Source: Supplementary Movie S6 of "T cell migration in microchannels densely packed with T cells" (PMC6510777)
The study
The authors fill ICAM-1-coated PDMS microchannels (4 µm high, about 1.5 mm long, 15 to 80 µm wide) with activated mouse DO11.10 T cells at high density, as a model of crowded lymphoid organs, and measure how channel width and medium tonicity affect cell motion.

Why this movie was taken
It is the hypotonic condition in a 15 µm wide channel. Medium was diluted 1:1 with deionised water (about 140 mOsmol, against 280 in normal medium) for 1.5 h before imaging. Single panel, channel running horizontally. Greyscale is DiI, a membrane dye that labels the cells unevenly as speckles, so single cells are not outlined. Red arrows are local velocity vectors computed from the speckles by particle image velocimetry; their length scale is not stated. Epifluorescence, 40x, one frame every 15 s; printed clock (mm:ss) 00:00 to 06:30. Scale bar 15 µm. The medium is not labelled in the frames; it is taken from the supplement's legend.

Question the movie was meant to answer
How do densely packed T cells move in a narrow channel in hypotonic medium, in speed, direction and local rotation?

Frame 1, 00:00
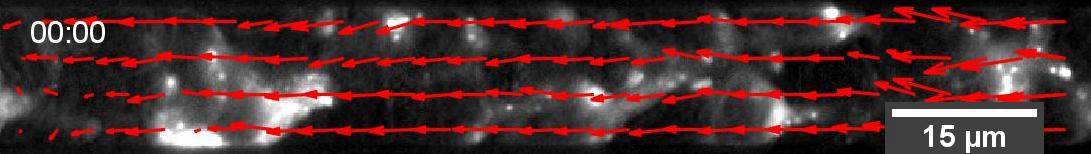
Activated T cells are packed into a channel 15 µm wide and 4 µm high, a space probably only one or two cells across, so each cell presses on walls and neighbours. T cells usually crawl by polymerising actin at the front and contracting myosin at the rear; here LFA-1 can grip the ICAM-1 coating, and crowding means a cell can advance only if its neighbours yield or move too. Dilution to about 140 mOsmol draws water into cells, and lymphocytes typically swell within minutes, then partly recover volume by losing K+ and Cl-. After 1.5 h they may therefore be softer, more dilute or still tightly wedged; the experiment asks how this changes speed, direction and rotation.

The cells already move as a column: nearly all velocity vectors point along the axis toward the same end, with similar lengths from wall to wall, so there is little shear and no obvious vortex. Motion is weaker at the leading end, beside one wall, where vectors shrink and scatter around brightly labelled cells, perhaps a local obstruction; at the trailing end, vectors tilt. Patchy DiI hides cell outlines, so swelling cannot be judged, and the vectors alone cannot separate active crawling from pushing or fluid drift.

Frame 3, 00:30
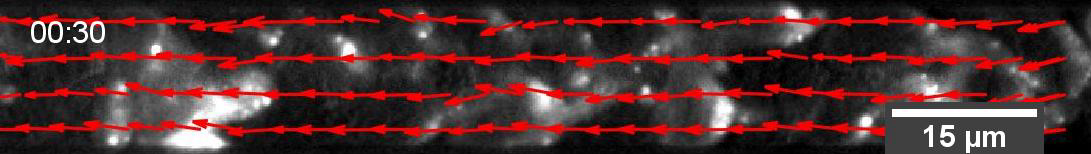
The T cells keep advancing as a coherent column. Most labelled features move about 4.5 to 6 µm along the axis in 30 s, or roughly 9 to 12 µm/min, close to crawling speeds reported for activated T cells. Hypotonic treatment has therefore not stopped them. Labelled cells largely keep their order and spacing, as expected if each moves into space vacated by the one ahead, and no vortex appears. This speed fits integrin-supported actomyosin crawling, but carriage by bulk flow would look similar.

One very bright patch against the wall near the leading end barely shifts, while membrane beside it slides past by about 5 µm. It is probably a cell, or part of one, held by adhesion or wedging, so cells can slip past a local anchor. The nearby vectors, short at first, are long by 00:15: the weak motion noted earlier was brief and the patch does not block the column. Because the vectors now run over the stationary patch, they probably average in its moving neighbours and hide this local slip.

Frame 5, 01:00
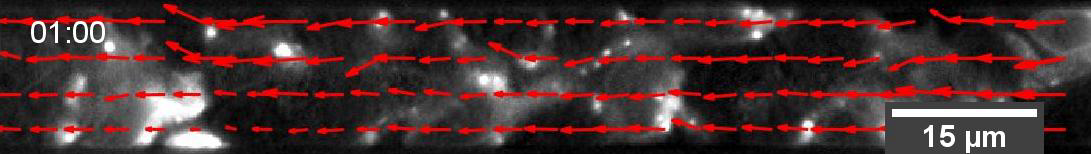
The T cells keep advancing as one column, but no longer at an even pace. Membrane spots cover about 4 to 7 µm in 30 s (8 to 14 µm/min), and some neighbouring spots draw apart, so cells, or parts of them, are shifting past one another rather than moving as a rigid plug. That fits individual crawling with changing grip, though sheared flow is not excluded.

The anchored patch by the wall still does not move, while the bright membrane beside it slides past; its trailing end, once well behind the patch, is now level with it and blunter, perhaps a rear retracting. Vectors around and behind the patch shrink along that wall but stay long on the opposite side, a velocity gradient that implies local rotation without a vortex. The slowing there was therefore not just a brief early episode as I suggested; the anchor probably drags on its neighbours intermittently, although the cells behind it are dim and their vectors less certain.

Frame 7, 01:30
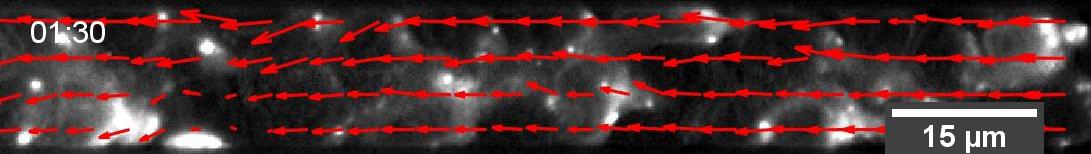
The T cells keep moving as one column, mostly at about 7 to 11 µm/min, and the cell beside the wall anchor has now got past it. Its bright trailing end slides about 5 µm while the anchored patch stays put. By 01:30 it lies just ahead of the patch and has shifted toward that wall, where the vectors tilt the same way, probably because the cell is filling the space beyond the obstruction. Spots ahead of it advance by a similar distance, so this step looks more like whole-cell translation than the rear retraction I suggested.

Across from the anchor, one spot covers nearly 8 µm (16 µm/min), while several behind it cover only 4 to 5.5 µm. Squeezing past the narrowed passage could speed cells up, but a second nearby spot moves only about 5 µm, so individual crawling differences may matter as much. Short vectors behind the patch maintain the shear, though few labelled features there support them. A tilt among mid-column vectors lasts only one frame, and no vortex forms.

At the trailing end, a rounded cell with a DiI-bright rear, possibly a uropod, follows in the same direction.

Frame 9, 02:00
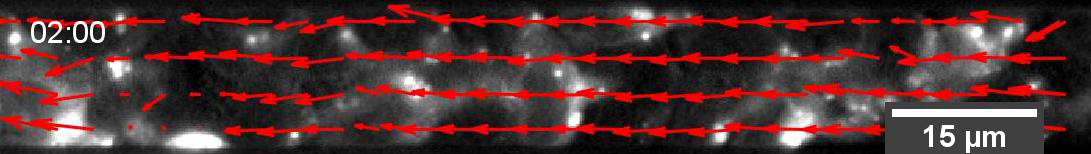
The T cells keep moving as one column, but they slide past one another more clearly. Spots along the wall opposite the anchor mostly cover 5.5 to 7 µm in 30 s (11 to 14 µm/min), while two bright spots mid-column cover only about 4 µm. An obstruction on one wall could by itself leave the free side faster, whether the cells crawl past it or are carried past it, so this pattern does not separate the two.

The cell that passed the anchor moves on about 5.5 µm, its DiI-bright rear tapering along the wall and then following, as a trailing uropod would. Behind it, one spot runs about 9.5 µm (19 µm/min) and shifts toward mid-channel, overtaking a wall-side spot that moves only 4 µm; it probably marks a cell entering the vacated space. Near-zero vectors there miss this motion, so they do not prove the dim region is still.

The anchor stays fixed. The rounded trailing cell seems to shorten, its rear advancing about 2 µm more than its front, perhaps by myosin contraction. No vortex forms.

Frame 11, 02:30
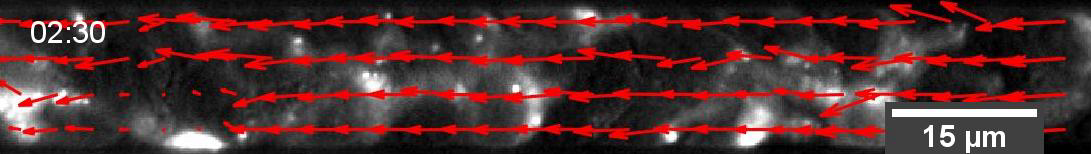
The T cells keep moving as one column, at about 8 to 12 µm/min, and those beyond the anchor now rearrange sideways. The cell that passed it advances about 5.5 µm while its DiI-bright rear leaves the wall and swings about 2 µm toward mid-channel. The spot that had run at 19 µm/min slows to about 12 and drifts the other way, ending against that rear; probably the faster cell has caught up and is limited by the one ahead. These opposed shifts imply local turning, but oblique vectors by the anchor last one frame and no vortex forms.

The anchor stays fixed, as does a faint patch just ahead of it, so the near-zero vectors there are partly real, contrary to my emphasis at 02:00. Opposite-wall spots still lead mid-column ones (5 to 6 against about 4 µm).

The formerly rounded trailing cell now tapers to a narrow rear near the wall, perhaps a uropod still gripping ICAM-1 as the body advances.

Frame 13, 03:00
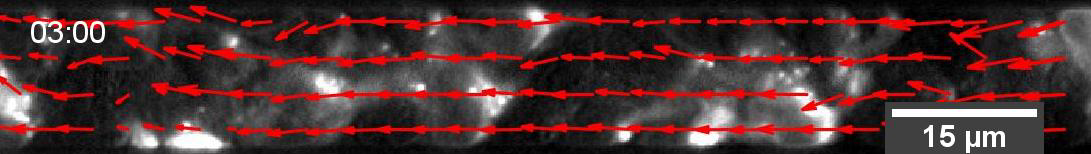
The T cells still advance as one column, now at a more even pace. Behind the anchor, spots along both walls and mid-column mostly cover 4.5 to 5 µm in 30 s (9 to 10 µm/min). Only two spots approaching and passing it along the opposite wall reach about 7 µm, shifting about 1 µm toward that wall. Cells probably speed up while squeezing past the obstruction, whether they crawl or are carried.

The anchor stays fixed, with near-zero vectors beside it, but the faint patch ahead becomes brighter and settles against the wall; arriving membrane or a cell changing shape could explain this.

In the trailing group, a thin tail near the opposite wall advances about 7 µm while the labelled body ahead moves only 4 to 5 µm. This shortening fits myosin-driven rear retraction after adhesion release, and passive drift alone would not readily produce it. Oblique trailing-end vectors lie over dim cells, and no vortex forms.

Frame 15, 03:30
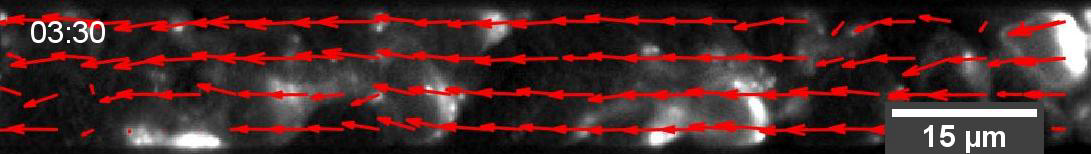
The T cells still advance as one column, mostly at about 8 to 12 µm/min, but the trailing group is compacting. The DiI-bright rear along the anchor-side wall moves about 6.5 to 7 µm while bright spots ahead of it cover only about 4.5 µm. If these mark one cell, it has shortened by roughly 2 µm, probably by myosin-driven rear contraction; if they mark two, the follower is closing on a slower neighbour. The rear also straightens from a slanted arc into a steeper edge, consistent with the tail pulling in.

Behind it another cell with a bright rear enters. A spot ahead of that rear covers about 8 µm, drifting about 3 µm toward mid-channel, so the oblique vectors nearby reflect at least some real sideways motion.

The anchor and the faint patch ahead stay fixed, while cells passing along the opposite wall cover about 6 µm and shift about 1 µm toward it. Local shear therefore persists, without a vortex. Beyond the anchor, the cell at the leading end leaves view.

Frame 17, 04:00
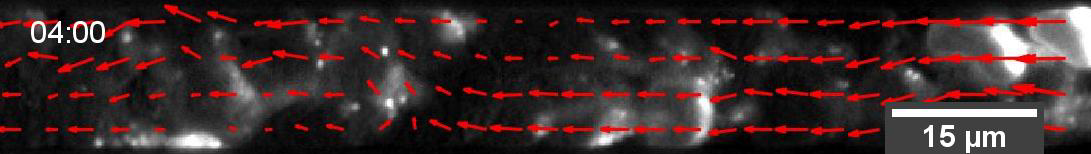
The T cell column keeps advancing, but its trailing end is catching up. Through most of the column, labelled spots cover about 4 to 6 µm in 30 s (8 to 12 µm/min). The cell with the bright rear that has just entered moves faster: its front gains nearly 8 µm and its DiI-bright rear about 6.5 µm, so it lengthens slightly, probably by protruding toward the cell ahead. Another labelled cell enters directly behind it.

About 20 µm behind the anchor, a cell's membrane-rich rear leaves the anchor-side wall and gathers mid-channel, probably as adhesion there releases and myosin retracts it. Vectors around it turn toward mid-channel, implying local turning without a closed vortex. The anchor stays fixed, but the faint patch ahead of it spreads about 3 µm down-channel along the wall as separate spots; stretched or shed membrane could explain this.

Vectors shorten sharply along most of the column at 04:00, yet the spots under them have barely slowed over the preceding 15 s. Drawn vector length is therefore a poor guide to how fast the cells are moving here.

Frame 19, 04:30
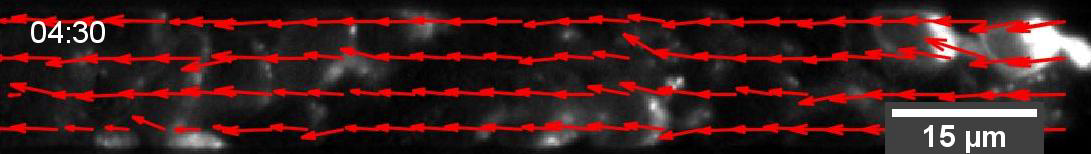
The T cell column keeps its pace: mid-column spots along the anchor-side wall cover about 5 to 6 µm (10 to 12 µm/min). The vectors become long and mostly axial by 04:30, a much larger change than the cells' speed, and over the still-fixed anchor they shorten without reaching zero. They therefore show direction better than local speed here.

The smaller patch lodged just ahead of the anchor now separates from it and slips about 3 µm along the wall, so that membrane was held less firmly than the anchor. About 15 µm behind the anchor, the membrane-rich patch that had gathered mid-channel moves on about 5 µm and shifts about 2 µm toward the opposite wall. If it is the rear of a cell reaching forward to the anchor, that cell is probably being steered around the obstruction. A spot near it on the anchor side covers only about 3.5 µm, so cells still slip past one another. Local turning persists, but no vortex forms.

At the trailing end, the entering cell's DiI-bright rear moves about 7 µm and its front 5 to 6, largely undoing its earlier lengthening, as in a crawling cycle of protrusion and contraction. Its follower now trails a narrow bright process, perhaps a stretched uropod or another cell arriving.

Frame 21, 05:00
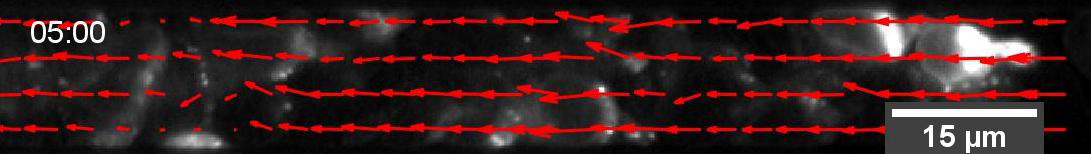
The T cell column keeps advancing at about 8 to 14 µm/min, with its fastest cell at the trailing end. The follower and its DiI-bright rear both gain about 7 µm, against 5.5 to 6.5 µm for the cell ahead, so it nearly closes the gap. The bright process behind it swings from oblique to axial and keeps pace, making a towed uropod more likely than the separate arriving cell I considered.

Mid-column, a bright curved membrane on the anchor-side half, probably a cell edge, advances about 5.5 µm, while a spot beside it covers only about 4 µm and falls behind. Neighbours therefore still slip.

At the anchor, which stays fixed, vectors collapse across most of the channel's width. Yet a line of membrane spots reaches it after moving about 6 µm, and a slanted membrane slides past by about 5 µm. The collapse is therefore not slowing already seen; it could precede a brief stall or be a tracking failure among faint cells. No vortex forms.

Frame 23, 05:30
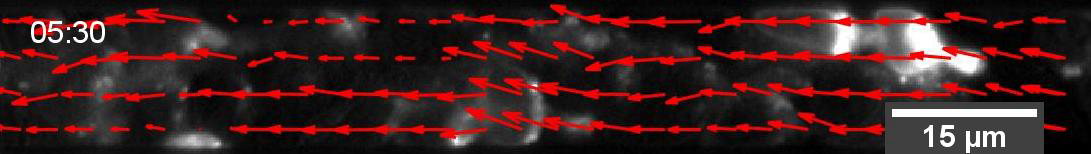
The T cell column keeps advancing, but cells beside the anchor now move at very different speeds. A membrane-rich patch on the opposite side runs about 9.5 µm in 30 s (19 µm/min) and shifts toward that wall, overtaking a nearby spot that covers only about 4 µm. Meanwhile the line of membrane spots level with the still-fixed anchor creeps less than 1 µm by 05:15, then picks up somewhat. Part of the vector collapse at 05:00 was therefore a real local stall, not just tracking failure. Cells probably squeeze around a neighbour held up by the anchor; the strong shear implies local rotation, but no vortex forms.

Mid-column, the curved membrane gains about 7.5 µm while the bright spot ahead gains about 4. If both belong to one cell, it has shortened by about 3 µm, probably by myosin-driven rear contraction.

The trailing follower slows to about 5 µm, matching the rear of the cell ahead, as if now limited by it. Its tail swings oblique but keeps pace, supporting a towed uropod.

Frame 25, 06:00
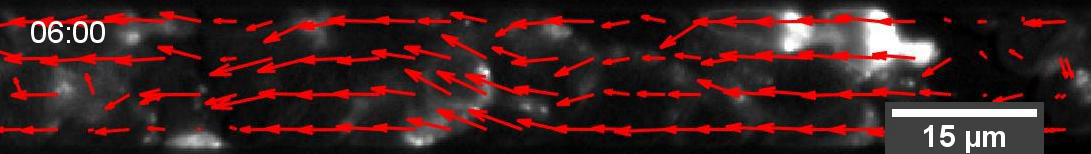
The T cell column keeps advancing, mostly at about 7 to 11 µm/min, but membrane beside the anchor is still held back. The line of spots there moves only about 3 µm, slowing to about 4.5 µm/min by 06:00, and edges past the downstream tip of the still-fixed anchor. A second line behind it, nearer mid-channel, covers nearly 5 µm and closes the distance between them from about 7 to 5 µm. The fast patch opposite slows from 19 to about 12 µm/min and stretches as its dimmer rear falls behind. The speed difference across the channel therefore narrows mainly because the runner slows, not because its neighbour has come free.

Mid-column, the curved membrane gains about 5 µm at its mid-channel end but more at its wall end, so it slants away from the anchor-side wall; the spot ahead gains only about 4. This further supports a cell rear losing wall grip and being pulled in by myosin. Oblique vectors there match this local turning, but no vortex forms.

In the trailing pair, the leading rear gains about 5 µm and the follower's rear about 4, with its towed tail swinging back to axial. Behind it, vectors scatter although a dim rounded outline, probably another cell, enters and advances, so they do not show a halt.

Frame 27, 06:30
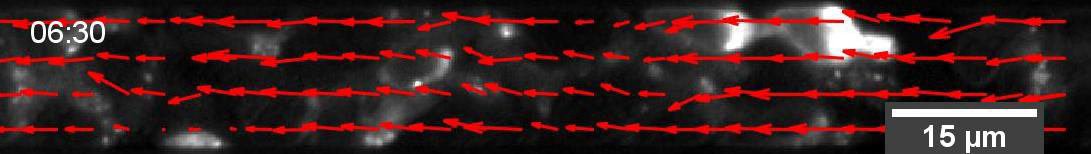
The T cell column keeps advancing, mostly at about 7 to 11 µm/min, and local turning subsides. The curved mid-column membrane now gains just over 4 µm at both ends, so its slant holds, probably because the retracting rear has caught up with its cell. The oblique vectors there fade as well. A spot behind it covers about 5.5 µm and closes in.

Beyond the fixed anchor, the held-up membrane spots gain only about 1 µm by 06:15, then about 3.5 µm, so they finally move at the column's pace or faster. The fast patch opposite keeps about 12 µm/min.

In the trailing pair, the leading bright rear gains about 6 µm and the follower's rear only about 4, so the stretch between them lengthens by about 2 µm; the follower may be stretching before its next contraction. The newly entering cell advances about 4 µm.

Throughout, these hypotonically treated cells moved one way, with shear and brief turning but no vortex. Without an isotonic comparison, this movie cannot show what the dilution changed.

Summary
Activated T cells packed into a channel about 15 µm wide moved as one column toward the same end from 00:00 to 06:30. Labelled membrane usually advanced at 8–11 µm/min, with little change over time. Crawling T cells usually pair actin-driven protrusion with myosin-driven rear retraction, using LFA-1 to grip ICAM-1 (PMC4865483). Several DiI-bright rears changed in ways that fit this cycle: one shortening or closing up at 03:30, one cell lengthening at 04:00 and shortening by 04:30, and a mid-column edge being pulled in at 05:30–06:00.

The column was not a rigid plug. A bright wall patch stayed fixed throughout, while one cell slid past it by 01:30 and others later squeezed by on the opposite side. Next to it, neighbours reached 19 µm/min at 02:00 and 05:30, while membrane level with it nearly stalled at 05:15, crept at about 6 µm/min until 06:15, then moved on. These differences produced shear and brief turning that faded by 06:30. Active crawling probably contributed, but carriage by flow or pushing was not excluded.

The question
Partly answered. In this hypotonic channel, cells moved at a median of about 9.5 µm/min by spot tracking, with local extremes from near zero to 19. Direction was uniform: the column never reversed, and about 97% of tracked regions moved toward the same end. Local rotation was weak and brief, appearing as velocity gradients or oblique vectors near the anchor (01:30, 05:00–05:30) and mid-column (04:00, 06:00). No closed vortex formed.

Vectors have no stated scale and sometimes disagreed with spots: at 04:00 they shrank by about 40% while the cells kept their pace, so their lengths are poor evidence of speed. In the paper's companion 15 µm movies, tracked the same way, control cells had a similar median (about 10 µm/min) but a wider spread, and some 7% of regions moved against the rest; in hypertonic medium cells were slower (about 4 µm/min) and moved both ways with no net direction. With one channel per condition, this suggests more uniform motion after dilution but cannot establish it. Without visible outlines, the movie cannot show swelling.

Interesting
1. A membrane-rich patch stayed on the wall for 6.5 min while cells passed it. Its immobility is certain; its identity is not. It could be a strongly adherent cell, a wedged cell or a shed fragment. A smaller patch lodged just ahead of it by 03:00 and slipped about 3 µm along the wall by 04:30, so wall-held membrane can partly let go. Nuclear and viability dyes would identify the patch, and acute LFA-1 blockade would test whether integrin holds it.

2. Membrane beside the patch stalled at 05:15 and stayed slow for about a minute while a neighbour ran past and membrane behind closed in. This may be local jamming, in which one slow cell redirects others. I am fairly confident of the stall but less sure of its cause. Sparse whole-cell labelling and channels with artificial wall bumps could test it.

3. Trailing cells lengthened and shortened, and one towed a narrow tail (04:30–06:30), suggesting uropods and contraction cycles persist after dilution. I am moderately sure, as DiI may join two cells. Imaging myosin and a uropod marker such as CD44, with and without ROCK inhibition, would test this; tracer beads would measure passive flow.

